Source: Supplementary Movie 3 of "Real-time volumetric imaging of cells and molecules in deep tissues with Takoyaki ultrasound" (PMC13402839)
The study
The authors develop a 3D ultrasound pulse sequence (Takoyaki) for a 15 MHz, 1024-element matrix probe, to image gas vesicles (GVs, gas-filled protein nanoparticles) and cells expressing them.

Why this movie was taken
To test live volume imaging in an anaesthetised adult male mouse with part of the skull removed. GV solution (4.5 µL) is infused through a tilted syringe into the right lateral ventricle over 60 s, starting about 40 s into the recording (between volumes 11 and 12). Green: Takoyaki amplitude-modulation (AM) signal, which selects nonlinear scattering from GVs; the needle can cause artifacts. Red: power Doppler image of blood vessels, taken before injection as a reference. Top row: mouse brain atlas for orientation, white box marking the imaged region. Bottom row: the recording. Columns: posterior, top and diagonal views. One volume (192 ms acquisition) every 3.8 s, played 20 times faster. Yellow, magenta and cyan arrows: X, Y and Z, each 1 mm.

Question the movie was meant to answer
Where does GV signal appear in the imaged volume before, during and after infusion, and how does it change over time?

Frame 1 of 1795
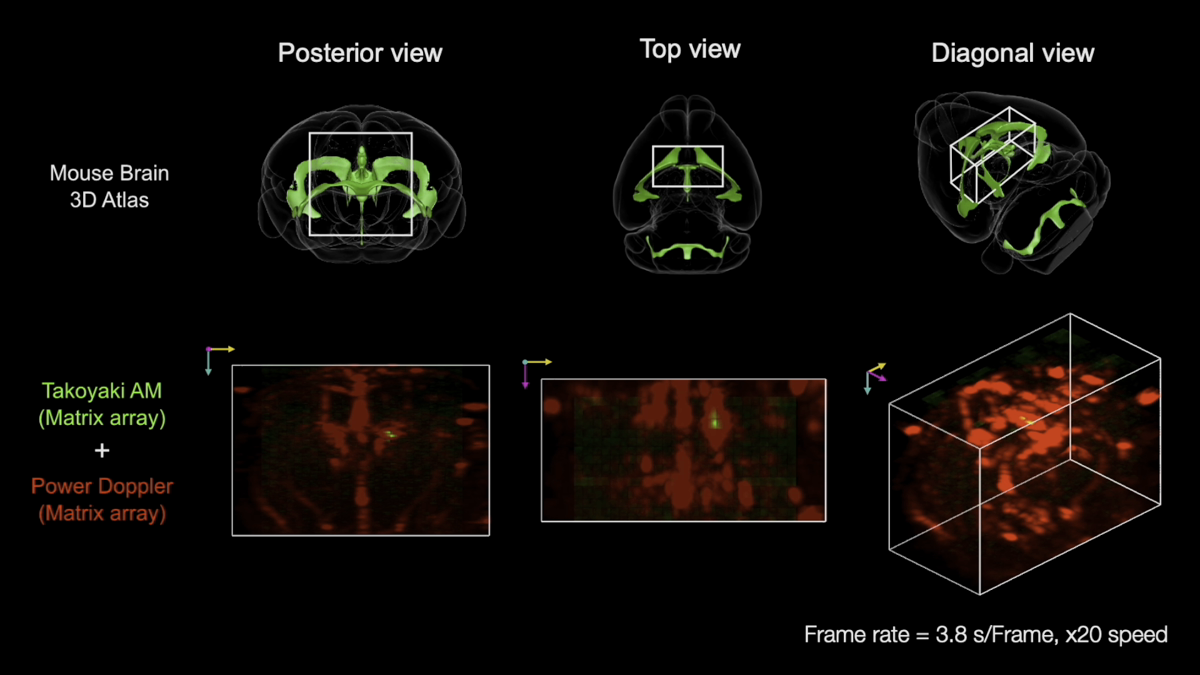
The brain's ventricles are connected, fluid-filled chambers. In general, the choroid plexus secretes cerebrospinal fluid (CSF) into them, and the fluid drains from each lateral ventricle through an interventricular foramen into the third ventricle, then through the aqueduct to the fourth. Arterial and respiratory pulsations and beating ependymal cilia stir and move it. The atlas box covers parts of the lateral ventricles on both sides and the midline third ventricle. The experiment will infuse gas vesicles into the right lateral ventricle. Their protein shells deform nonlinearly under ultrasound, so the AM signal should show where they travel in the CSF. Because 4.5 µL in 60 s is large and fast for a mouse ventricle, the infusion itself will probably drive much of the early spread.

For now the ventricles are in their pre-infusion state, with only faint, diffuse AM background and no filled chamber outlined. One small AM focus sits just right of the midline at a depth plausible for the right lateral ventricle. It is probably a needle-tip artifact, although a trace of leaked vesicles is possible. The power Doppler reference maps perfused vessels, including a strong midline column and branches on both sides. It serves as a fixed anatomical landmark and does not report current blood flow.

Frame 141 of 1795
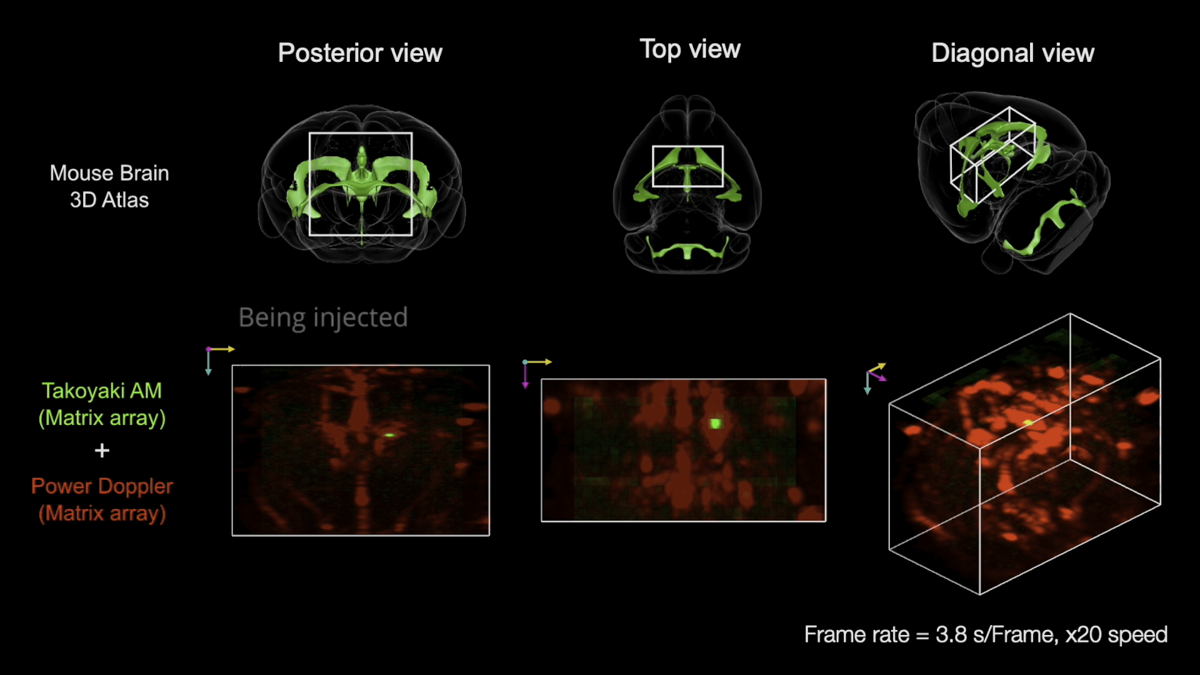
The infusion has just begun, and the first gas vesicles are probably emerging into the CSF of the right lateral ventricle. The AM focus there has become brighter and more compact as the injection label appears, without leaving its earlier position about 1 mm right of the midline. Through the roughly 40 s before this, the focus did not drift, but it slowly brightened and almost doubled its summed signal. The fixed position fits the needle tip, while the gradual gain suggests that a trace of vesicles may already have been seeping out or collecting at the tip, with no current strong enough to carry them off.

Because the artifact and the injection site coincide, some of the brightening could still come from pressure or slight needle movement when the plunger starts.

No AM signal yet outlines the rest of the right ventricle, the third ventricle or the left side. Gas vesicles are typically 100 nm or more across, so diffusion would carry them only micrometres between volumes. Any rapid filling that follows would therefore have to come from bulk flow, mainly the injected fluid displacing CSF.

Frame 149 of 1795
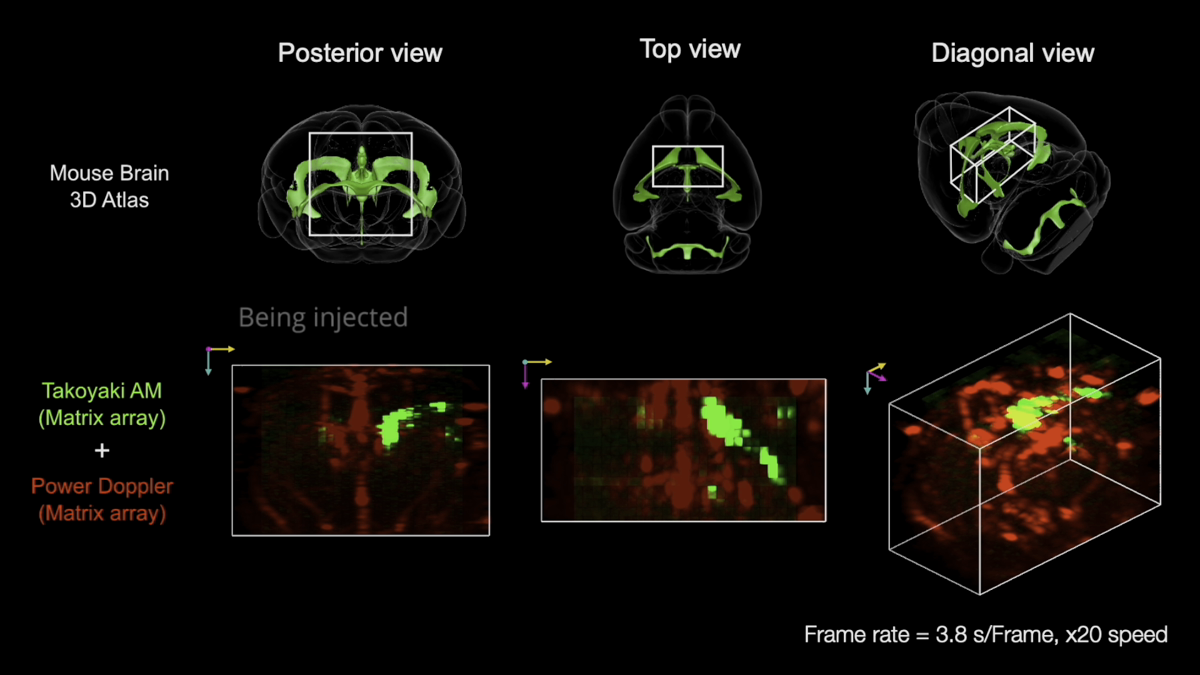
Injected fluid is now carrying gas vesicles through the right lateral ventricle. Within about one volume interval, AM signal has grown from the small tip focus into a band roughly 4 mm long, running from near the midline backward and outward and arching toward shallower tissue. That course resembles the right lateral ventricle in the atlas. Its far end lies more than 3 mm from the tip, so the front moved at close to 1 mm/s. That rules out diffusion and supports infusion-driven displacement of CSF. The dim gap along the band could be a narrow stretch of the chamber or uneven mixing.

Because the syringe is tilted, a needle artifact or backflow along its track could contribute to the band, though no shaft was visible before infusion.

The weak foci to the left, to the right and behind lie at similar distances from the bright source, so they are probably ultrasound side or grating lobes. They are not yet evidence that vesicles have crossed to the left ventricle, and no clear third-ventricle filling is visible.

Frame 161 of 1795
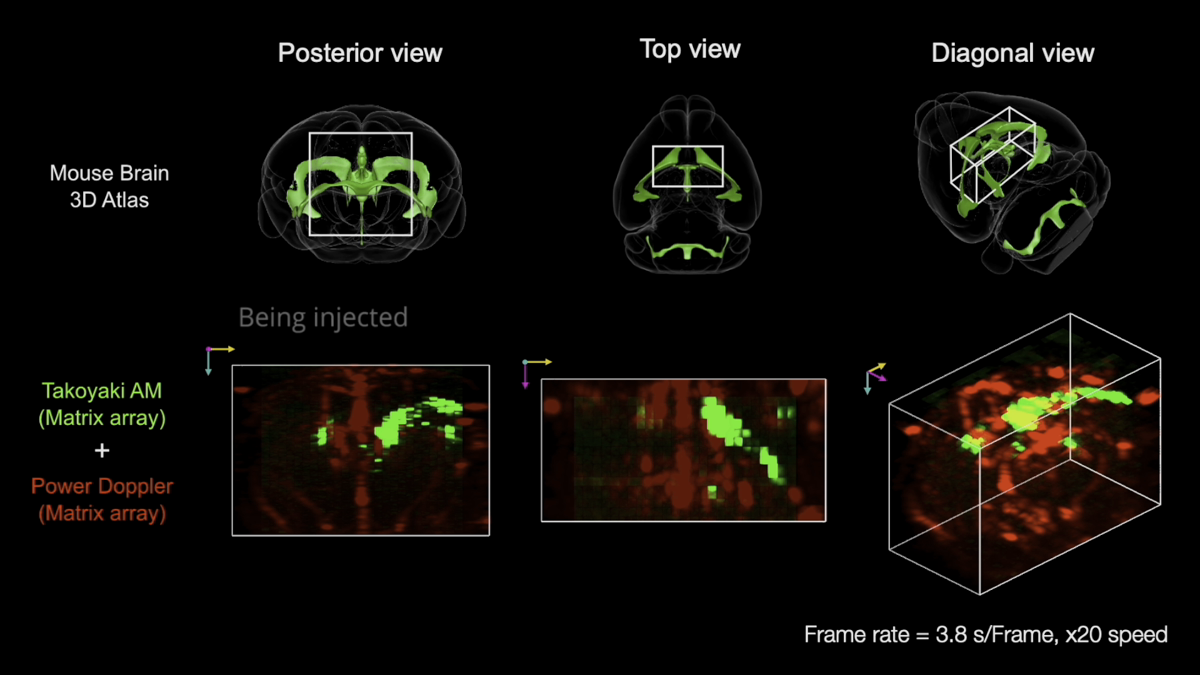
Continuing infusion is pushing more gas vesicles into the outer part of the right lateral ventricle. In the posterior view, the once-thin outer end of the AM band has thickened over about one volume and now reaches the side limit of the AM field, so vesicles may already extend farther than we can see. The diagonal view shows the same lengthening; the top view has not visibly refreshed, so its unchanged band does not mean flow stopped. The stretch between source and outer end remains patchy, probably from a thin chamber or incomplete mixing.

The foci on either side brightened together, still at nearly equal distances (about 2.5 mm) and similar depth to the source. This favours lobe artifacts over vesicles crossing to the left ventricle. Faint new specks below the source and toward the midline could be vesicles approaching the interventricular foramen, but could equally be artifacts; no continuous path into the third ventricle is visible.

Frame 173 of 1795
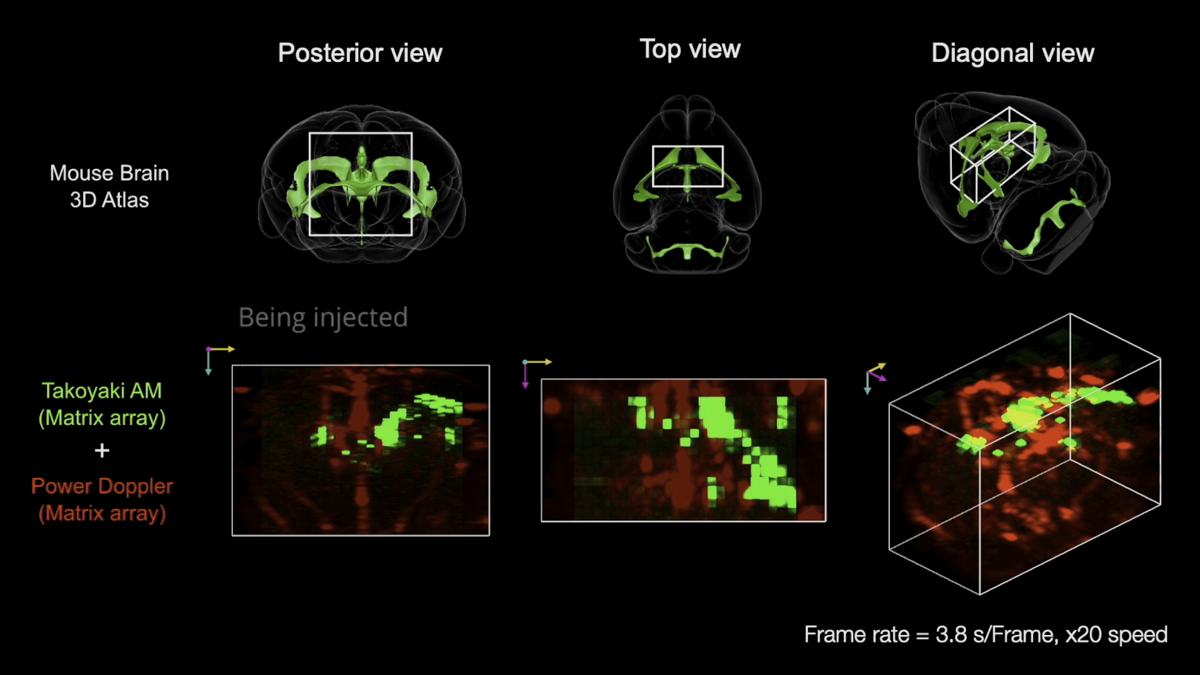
The infusion is still pushing gas vesicles backward and outward through the right lateral ventricle, and the outer part is now filling in width. In the refreshed top view, the two separated AM patches have joined into a nearly continuous path. Its rear end first reached the side limit of the AM field, then broadened toward the midline to more than 1 mm, probably because the chamber is wider there and vesicles are accumulating. The stretch nearer the source remains narrow and patchy.

A chain of small foci now runs from the source back to the midline and slightly left of it, slightly deeper than the source. These foci do not share the roughly 2.5 mm lobe spacing, so they could be the first vesicles passing the interventricular foramen toward the third ventricle. They remain disconnected, and artifacts are still possible. The foci at lobe spacing strengthened with the source, so left-ventricle filling is still unproven.

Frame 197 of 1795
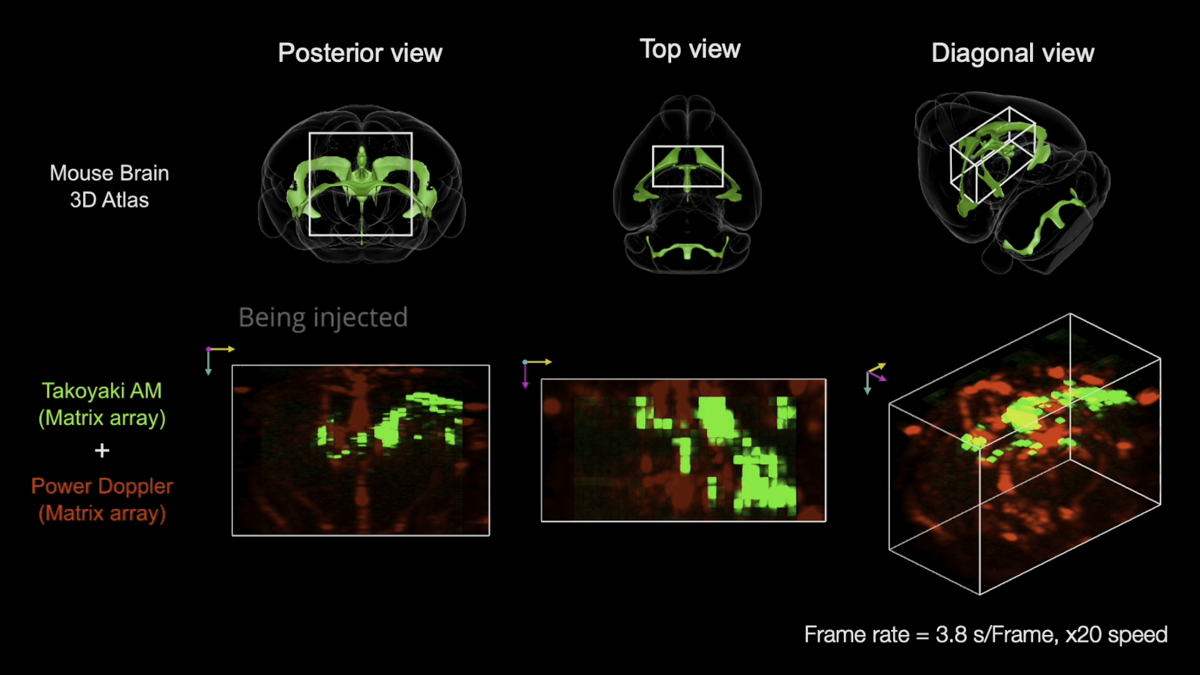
Gas vesicles have probably now entered the third ventricle, as infusion pressure drives CSF and vesicles medially as well as outward. Over two volumes (about 7.6 s), the scattered midline foci have given way to a narrow AM strip that lengthened backward in two steps to a little over 1 mm. In the posterior view, a nearly continuous trail now dips from the source toward the midline. A thin front-to-back strip fits the third ventricle, most likely its dorsal part, and its stepwise growth off the lobe spacing makes an artifact less likely. The path from the source remains broken, so passage through the foramen is inferred.

In the right lateral ventricle, the rear pool has spread forward and toward the midline, but it has uneven gaps, probably from incomplete mixing or shifting signal. The source itself is nearly unchanged.

A few foci now bridge the midline and the left lobe-like focus. They could mark vesicles nearing the left foramen, but left-ventricle filling remains unproven.

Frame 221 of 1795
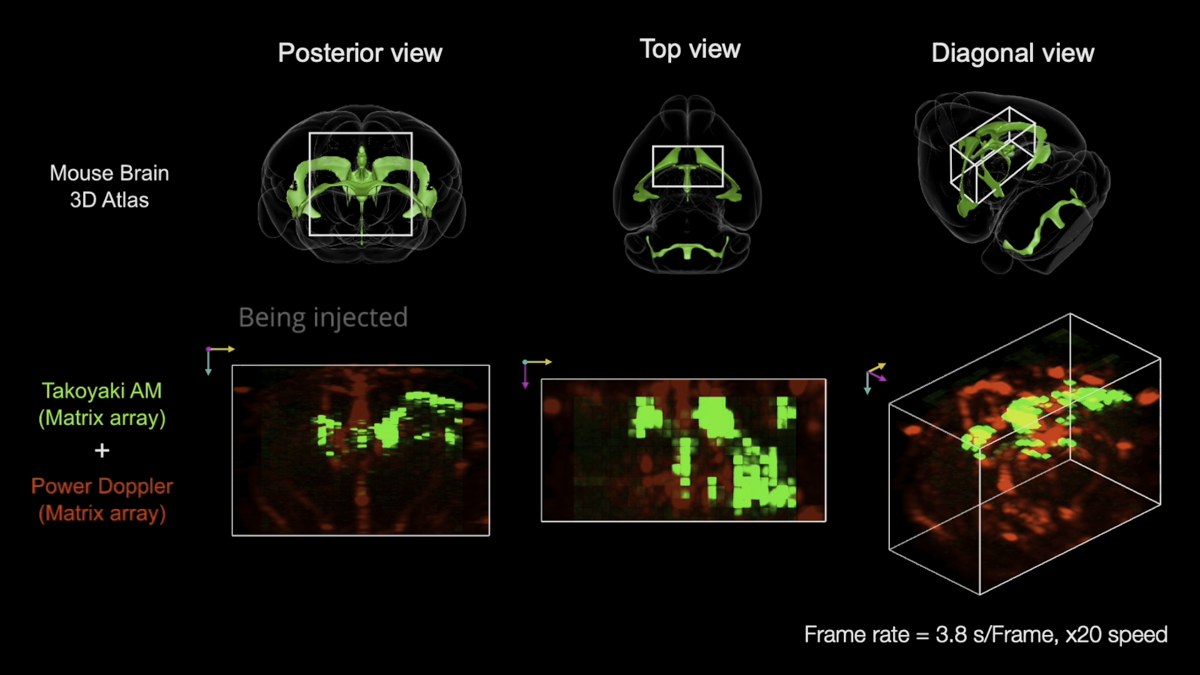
Gas vesicles are probably now spreading farther back through the third ventricle, and the first may be entering the left lateral ventricle. Over about two volumes, the midline AM strip barely extended at first, then a speck ahead of it merged into a strip about 2 mm long. This continued backward growth along the midline strengthens the third-ventricle reading and fits infused fluid pushing CSF toward the aqueduct.

On the left, the lobe-like focus has widened to more than 1 mm and gained a rear portion, while its partner on the right has not grown. A pure lobe pair should strengthen together, so this asymmetry is the first real support for left-sided vesicles, possibly superimposed on an artifact. To get there they would have to move up the left foramen against the usual drainage, plausibly under infusion pressure, but the link from the midline remains faint and broken.

The right lateral ventricle's rear pool keeps its extent; only its gaps shift, so it shows no clear net filling.

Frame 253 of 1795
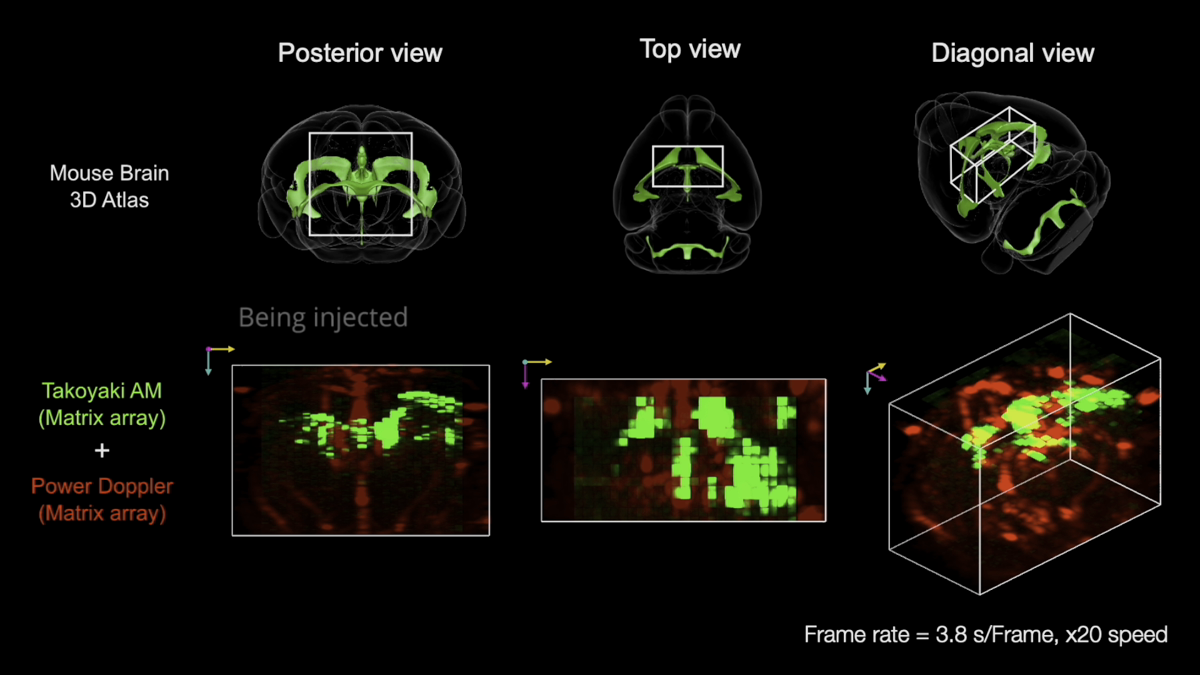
Gas vesicles are now very probably in the left lateral ventricle and moving backward and outward along it. Over nearly three volumes (about 10 s), the left AM patch first gained a faint speck at its outer rear edge. That speck then brightened and joined the patch, forming an oblique tail almost 1 mm long, and in the posterior view foci also spread outward. A lobe artifact should be a shifted copy of the right-sided signal, whose band slants the other way. The left tail instead mirrors that band, as the left ventricle would, while the lobe-like focus on the right stays unchanged. The front of the left patch may still contain artifact, and its link to the midline remains broken, so the route through the left foramen is inferred.

The third-ventricle strip became thicker and continuous but did not lengthen, suggesting that more vesicles are arriving in a stretch already reached. The right ventricle's rear pool still rearranges its gaps without clear net growth.

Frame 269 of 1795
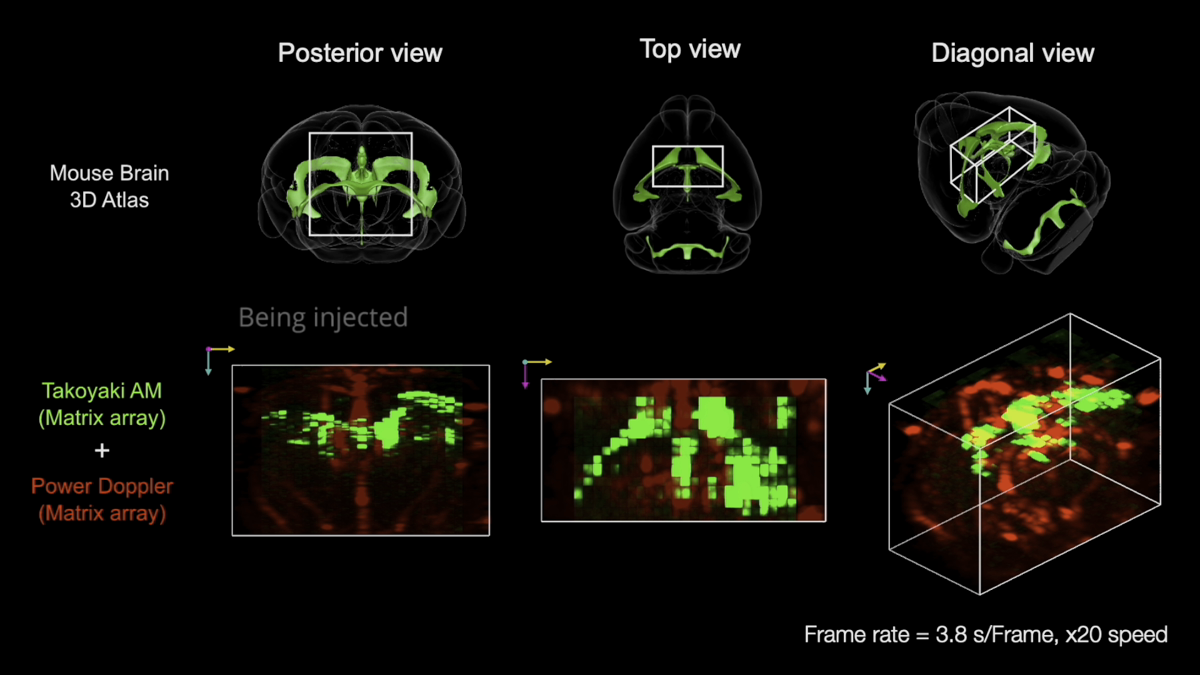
Gas vesicles are now streaming backward and outward along most of the imaged left lateral ventricle, so CSF spaces on both sides carry the infused material. In two volume steps, the left AM tail first gained a detached speck ahead of its tip, then became a nearly continuous curved trail, about 2.5 mm longer, that reaches the side limit of the AM field. At roughly 0.3 mm/s this is bulk flow, still presumably driven by the infusion. The trail mirrors the right ventricle's course, while the lobe-like focus on the right has grown no comparable tail, so a lobe artifact cannot readily explain it. The trail remains much thinner than the right-sided pool, probably because fewer vesicles have crossed or the stream occupies only part of the chamber.

The third-ventricle strip broadened at its front but thinned at its rear without lengthening, so net backward advance is not evident. The right pool rearranged without clear growth. The route through the left foramen is still inferred.

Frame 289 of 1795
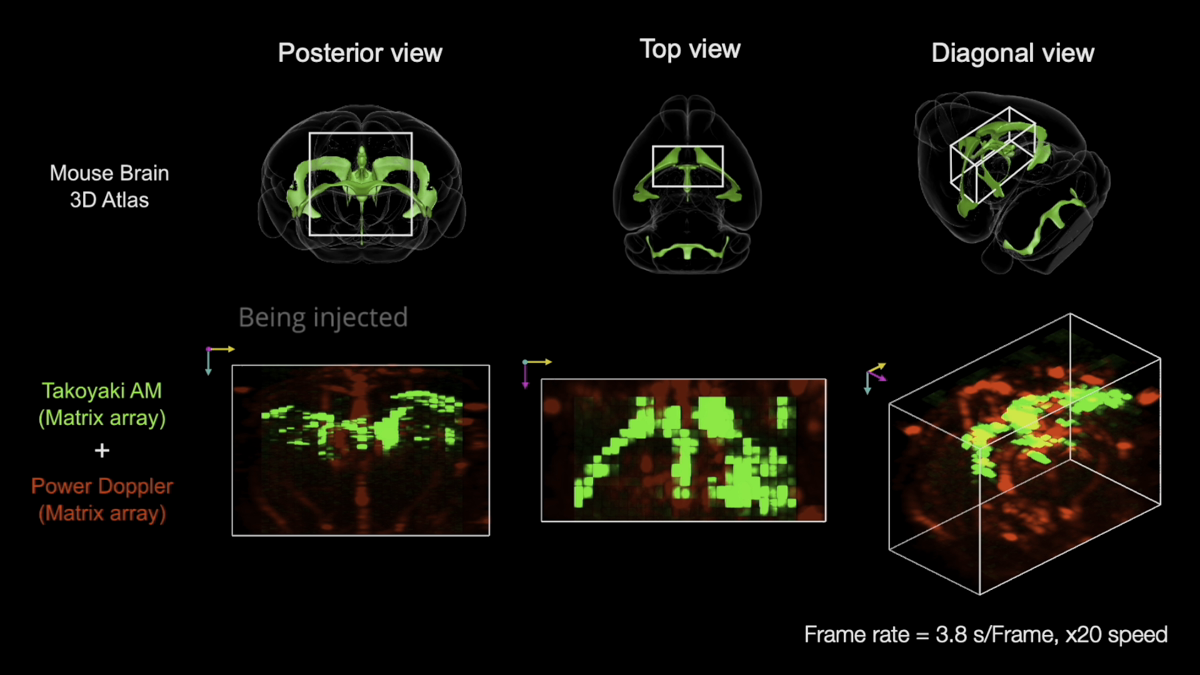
Gas vesicles are accumulating along the left lateral ventricle as the infusion continues, about 50 s after it began. Over two volume steps (about 7.6 s), the thin left trail became brighter and thicker, and its rear end extended along the side limit of the AM field. Because the trail had already reached that limit, the main change is more vesicles arriving along an established route, although some brightening could come from vesicles spreading across the chamber.

At the front, the left AM patch extended medially in the first step, then nearly met the front of the third-ventricle strip in the second. This strengthens the case for passage through the left foramen, but a projected view and possible lobe artifact at the patch leave the connection unproven.

The third-ventricle strip did not lengthen, so no further backward advance is evident. On the right, AM signal between the source and rear pool became more continuous, probably from better mixing or vesicle supply, while the pool itself rearranged without clear expansion.

